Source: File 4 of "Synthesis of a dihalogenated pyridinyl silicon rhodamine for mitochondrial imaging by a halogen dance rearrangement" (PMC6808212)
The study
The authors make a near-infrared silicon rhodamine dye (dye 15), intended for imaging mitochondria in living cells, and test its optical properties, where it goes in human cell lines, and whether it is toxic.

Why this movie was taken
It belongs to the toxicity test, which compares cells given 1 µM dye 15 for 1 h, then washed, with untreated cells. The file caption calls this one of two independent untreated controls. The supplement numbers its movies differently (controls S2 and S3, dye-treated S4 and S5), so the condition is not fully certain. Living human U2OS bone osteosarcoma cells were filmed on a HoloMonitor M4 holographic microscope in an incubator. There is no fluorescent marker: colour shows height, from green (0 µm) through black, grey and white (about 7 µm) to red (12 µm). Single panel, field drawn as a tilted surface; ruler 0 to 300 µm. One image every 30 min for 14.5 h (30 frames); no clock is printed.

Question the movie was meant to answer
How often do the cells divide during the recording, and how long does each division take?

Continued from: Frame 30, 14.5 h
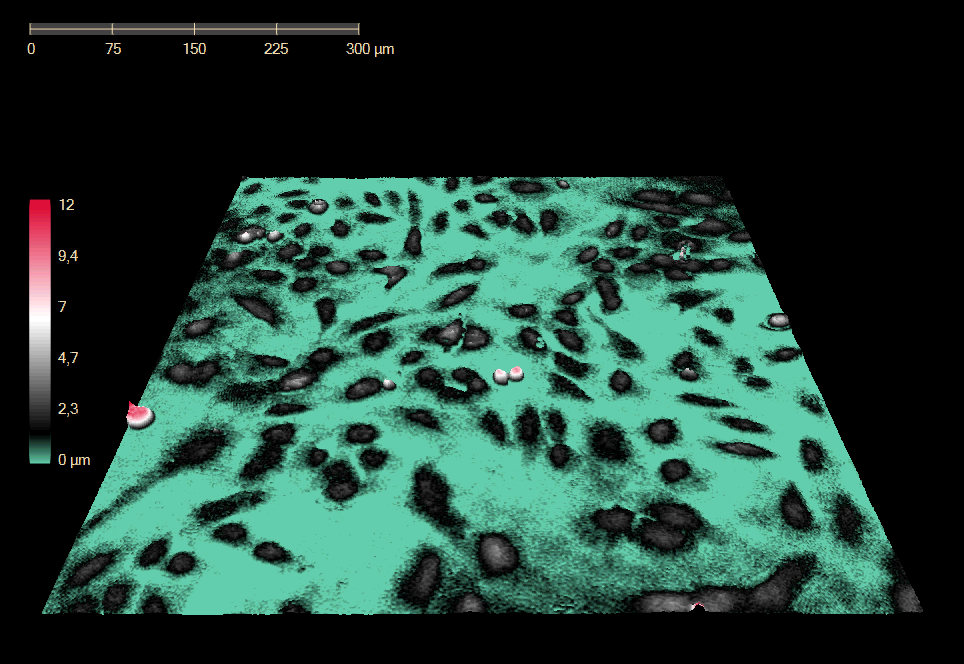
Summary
U2OS cells divide by temporarily giving up their spread shape. A flat interphase cell rounds up, probably as its adhesions loosen and its actomyosin cortex tightens. It cleaves into two tall lobes, and the daughters re-spread as adhesion returns. In other cultured cells, mitotic integrins bind the matrix but do not reinforce that grip (PMC10104879), which fits this order. Height alone reports the cycle here; chromosomes and spindle are unseen.

Most cells were flat at 0 h. The first clear roundings came at 1.5 h and cleaved by 2.0 h. Cells then entered mitosis asynchronously to the end, with loose clusters near 7–7.5, 10, 11.5–12 and 13.5 h. Most re-spread within about 1–1.5 h of rounding, but one back-left cell stayed round from 5.5 h until it became two-lobed at 9.0 h, and a back-right cell elongated only after about 2 h and later separated into two. Another back-right cell was tall from 7.0 to 10.5 h and collapsed by 11.0 h. Separately resolved cell bodies rose from about 79 (mean of the first five frames) to about 99 (last five), as expected of a proliferating population, with no sign of widespread death or arrest.

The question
The movie answers partly. About 30 cells rounded and then showed two lobes, or probable daughters, in 14.5 h: roughly two per hour across the field, or about one division for every three starting cells. Edge cells, incomplete splits, crowding and rounded stages missed between frames leave an uncertainty of several.

Rounding to cleavage usually took under an hour, and rounding to re-spreading about 1–1.5 h, occasionally 2 h. A height count agrees: 38 of 45 tall episodes, fragments included, lasted only one or two frames. Delayed cells took about 2–3.5 h to cleave. The clearest sequences are 6.5–8.5 h (right of centre), 9.0–10.5 h (right front), 11.5–13.5 h (front pairs) and 13.5–14.5 h (central cells). Sampling every 30 min cannot time individual phases.

This film alone cannot show a dye effect, and its untreated status is not fully certain. The same count gives 39 of 45 short episodes in the companion control and 43 of 49 and 40 of 50 in the films captioned dye-treated, with similar growth in cell bodies. No large effect stands out, but this measure is too coarse to exclude a small one or to identify a film's condition.

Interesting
The long-tall back-right cell was pressed against a neighbour that probably divided itself at 8.5–10 h. Three low bodies occupy its site by 12.5 h, where it had stood beside one, so it probably divided late and out of view. Prolonged checkpoint signalling could explain the delay, as could poor attachment. I am moderately sure of the delay, but not of its cause. Histone and tubulin markers with 3–5 min imaging would separate these, and MPS1 inhibition should shorten a true checkpoint delay; it does remove the checkpoint-dependent delay of cells lacking centrosomes (PMC11296703).

Three low bodies lie at the front right at 14.5 h, which could suggest a multipolar division of the large cell that cleaved at 12.5 h. Frame-by-frame tracking shows a simpler origin: two are its daughters, and the third is a daughter of the right-front cell that cleaved at 9.5 h and then crawled over. Confidence is high.

Some tall bodies are not mitoses. One at the back-left border stays tall all film without dividing. Small ones remain beside flat cells for hours: one appears during the left-hand division at 3.0 h and is followed to about 13 h, another beside a left-central cell from 6.0 h to the end, and a third is what remains of the ring-like cell. They could be shed fragments, persistent blebs or dead remnants. Membrane dye, annexin V and confocal sections would show whether they are connected, dying or engulfed.

